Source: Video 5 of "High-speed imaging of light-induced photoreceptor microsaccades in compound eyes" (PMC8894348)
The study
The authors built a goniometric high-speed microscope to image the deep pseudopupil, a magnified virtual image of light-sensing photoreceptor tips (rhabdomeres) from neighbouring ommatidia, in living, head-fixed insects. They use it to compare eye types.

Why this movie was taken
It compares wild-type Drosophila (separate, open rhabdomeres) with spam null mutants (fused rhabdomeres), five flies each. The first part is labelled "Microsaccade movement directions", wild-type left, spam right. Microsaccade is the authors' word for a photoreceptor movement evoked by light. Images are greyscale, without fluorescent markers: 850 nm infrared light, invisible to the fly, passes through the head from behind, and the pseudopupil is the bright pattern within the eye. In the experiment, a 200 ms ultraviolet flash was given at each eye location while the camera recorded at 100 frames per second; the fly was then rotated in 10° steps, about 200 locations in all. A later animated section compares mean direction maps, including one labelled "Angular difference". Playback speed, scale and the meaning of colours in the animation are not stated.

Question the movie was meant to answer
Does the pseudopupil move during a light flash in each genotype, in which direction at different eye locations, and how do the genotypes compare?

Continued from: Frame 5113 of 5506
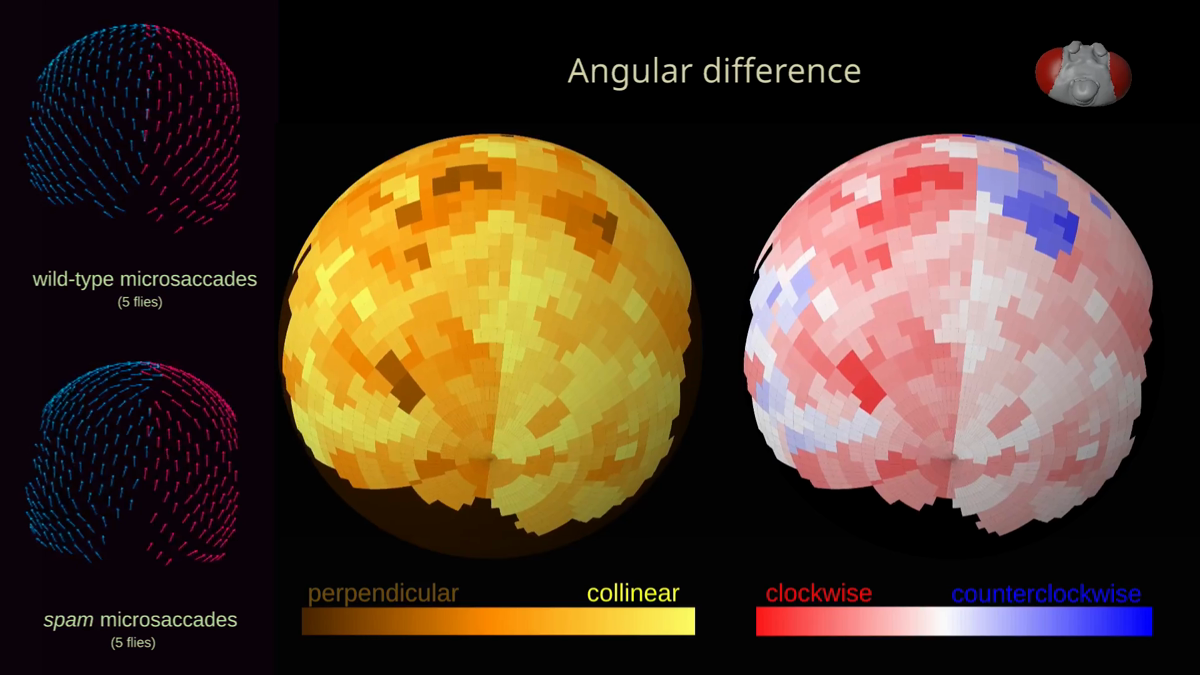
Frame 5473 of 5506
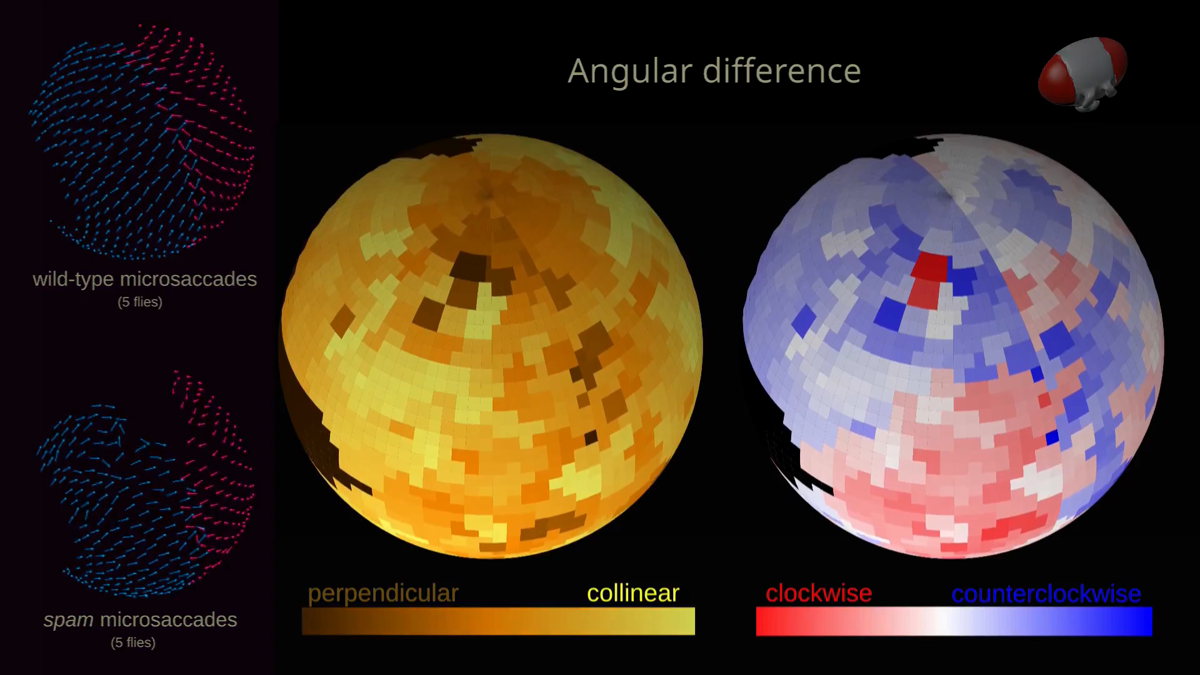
The photoreceptors show no new response; the static difference map turns from beneath the head, up one side and over the top, then dims as the movie ends. Across that eye's front and side, *spam* movement is turned moderately clockwise from wild type, while its dorsal retina is mostly counterclockwise. The other eye's frontal strip has the opposite sense, so mirrored differences still fit head pitch or altered anchoring.

The nearly perpendicular dorsal squares lie beside a region where *spam* arrows are irregular or missing, although wild-type arrows continue there. That favours weak *spam* tracking over a local reversal of contraction. The difference map is nevertheless filled across part of this gap, probably from neighbouring measurements, so my yaw argument, which relied on dorsal retina, was too confident.

Overall, fused rhabdoms still move in an ordered, mirrored pattern. Spam is not needed for contraction or its broad directional plan, but any genotype-specific local rotation remains unresolved.

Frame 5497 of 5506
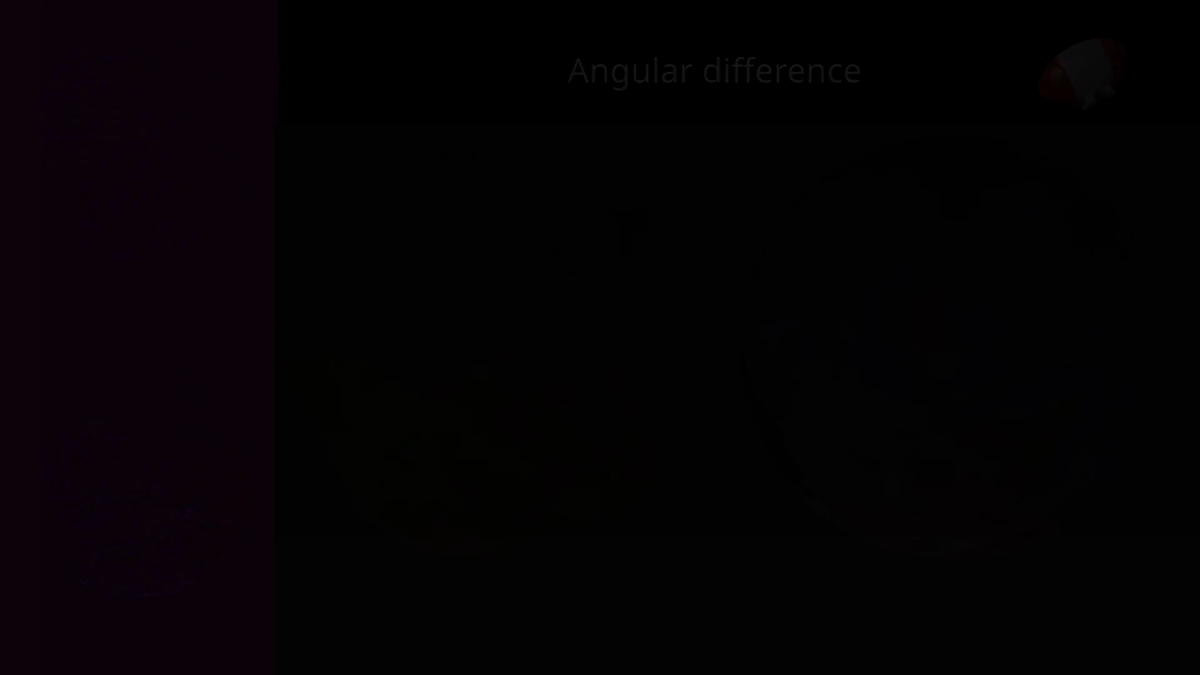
The photoreceptors show no new response. The static difference map holds its orientation and pattern while everything fades to black together, so this is the movie's end and not a decline in movement or in the genotype difference.

The answer rests on the live recordings as well as the mean maps: both separate wild-type rhabdomeres and fused *spam* rhabdomeres move during the light, in directions that vary smoothly over most of the retina and mirror each other between the eyes. *spam* pseudopupils moved only about 40% as far as wild-type ones in the live views, with every wild-type fly averaging more than any *spam* fly. I saw no sign that *spam* responses were slower, but the sampling was too coarse to exclude it. Contraction remains the probable cause, known from other work rather than seen here.

The difference map reports direction only, so this amplitude loss is absent from it. Its local differences could reflect altered anchoring, head alignment or weak tracking, the last especially dorsally, where individual *spam* flies disagreed most.

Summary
Fly photoreceptors guide light through rhabdomeres, and other work indicates that phospholipase C cleavage of PIP2 makes them contract and shift sideways. Playback speed is not stated, so I give frames. The opening pair (1–171) is still. In frames 181–2140, each of 49 views lasts 40 frames, and in nearly all of them the pseudopupils shift early and then hold while the head stays still. The shift averages about 2.3 pixels in wild type and 0.9 in *spam*. Wild-type ommatidia give broad pseudopupils, resolving into spots near the front, as expected of separate rhabdomeres; *spam* eyes give one small spot, often faint dorsally (1825–2149). Jumps between views are head rotations and eye switches.

Live wild-type direction turns from up-and-outward lateroventrally (181–360), through straight up at the front (821–1020), to medial dorsally (1821–2140). The wild-type mean map (2185–3265) shows the same pattern, mirrored between eyes. The *spam* map (3325–4333) follows this plan, with an apparently earlier medial turn and irregular arrows at the frontal midline and rear dorsal edges. The difference map (4417–5497) shows closest agreement ventrally and larger deviations at the mid-height front and dorsally. Map rotations and fades were presentation, not responses.

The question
Largely answered. The pseudopupil moves in both genotypes, visibly within the live views, although the flash itself is not marked. Direction depends on eye location: up and outward ventrally, up at the mid-height front, toward the midline dorsally, mirrored between eyes (live 181–2140; maps 2233–4333). The genotypes share this pattern, so separate rhabdomeres are not required for it, but *spam* pseudopupils move only about 40% as far, and every wild-type fly averaged more than any *spam* fly. Directions agree best ventrally and differ most in frontal mid-height and dorsal patches (4417–5473). Head alignment, a few boxes on the wrong eye near the front (1381, 1701) and weak dorsal *spam* tracking could explain some local differences. Timing looked similar but was only coarsely sampled.

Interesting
1. Wild-type direction turns gradually, without an up-down reversal at mid-height, both live (181–2140) and in the map (2233–2929), although rhabdomere patterns mirror across the equator (PMC8944591). Anchoring or gradual rotation of ommatidia may steer movement. I am sure of the pattern, not the cause. Test: map rhabdomere orientation and movement in the same eyes, then repeat in planar-polarity mutants.

2. *spam* pseudopupils move less and seem to turn medially lower on the face (live 701–1380; maps 3325, 4417). Spam also patterns the matrix caps that tether rhabdomere tips to the cone cells (PMC12167501), so its loss may alter anchoring as well as separation. I am sure of the smaller shift; confidence in the turn is low, because at several matched steps *spam* heads showed more of the dorsal head. Test: align heads by anatomical landmarks, measure tip movement directly, restore Spam, and disturb the caps without fusing rhabdomeres.

3. Dorsal *spam* pseudopupils are faint even where nearby cuticle transmits strongly (1825–2149). Fused rhabdoms may guide less light there, through smaller area or altered structure. I am sure of the faintness, unsure of the cause; pigmentation or head transmission could contribute. Test: measure dorsal and ventral rhabdoms by electron microscopy, and image pigment-matched flies under calibrated infrared.

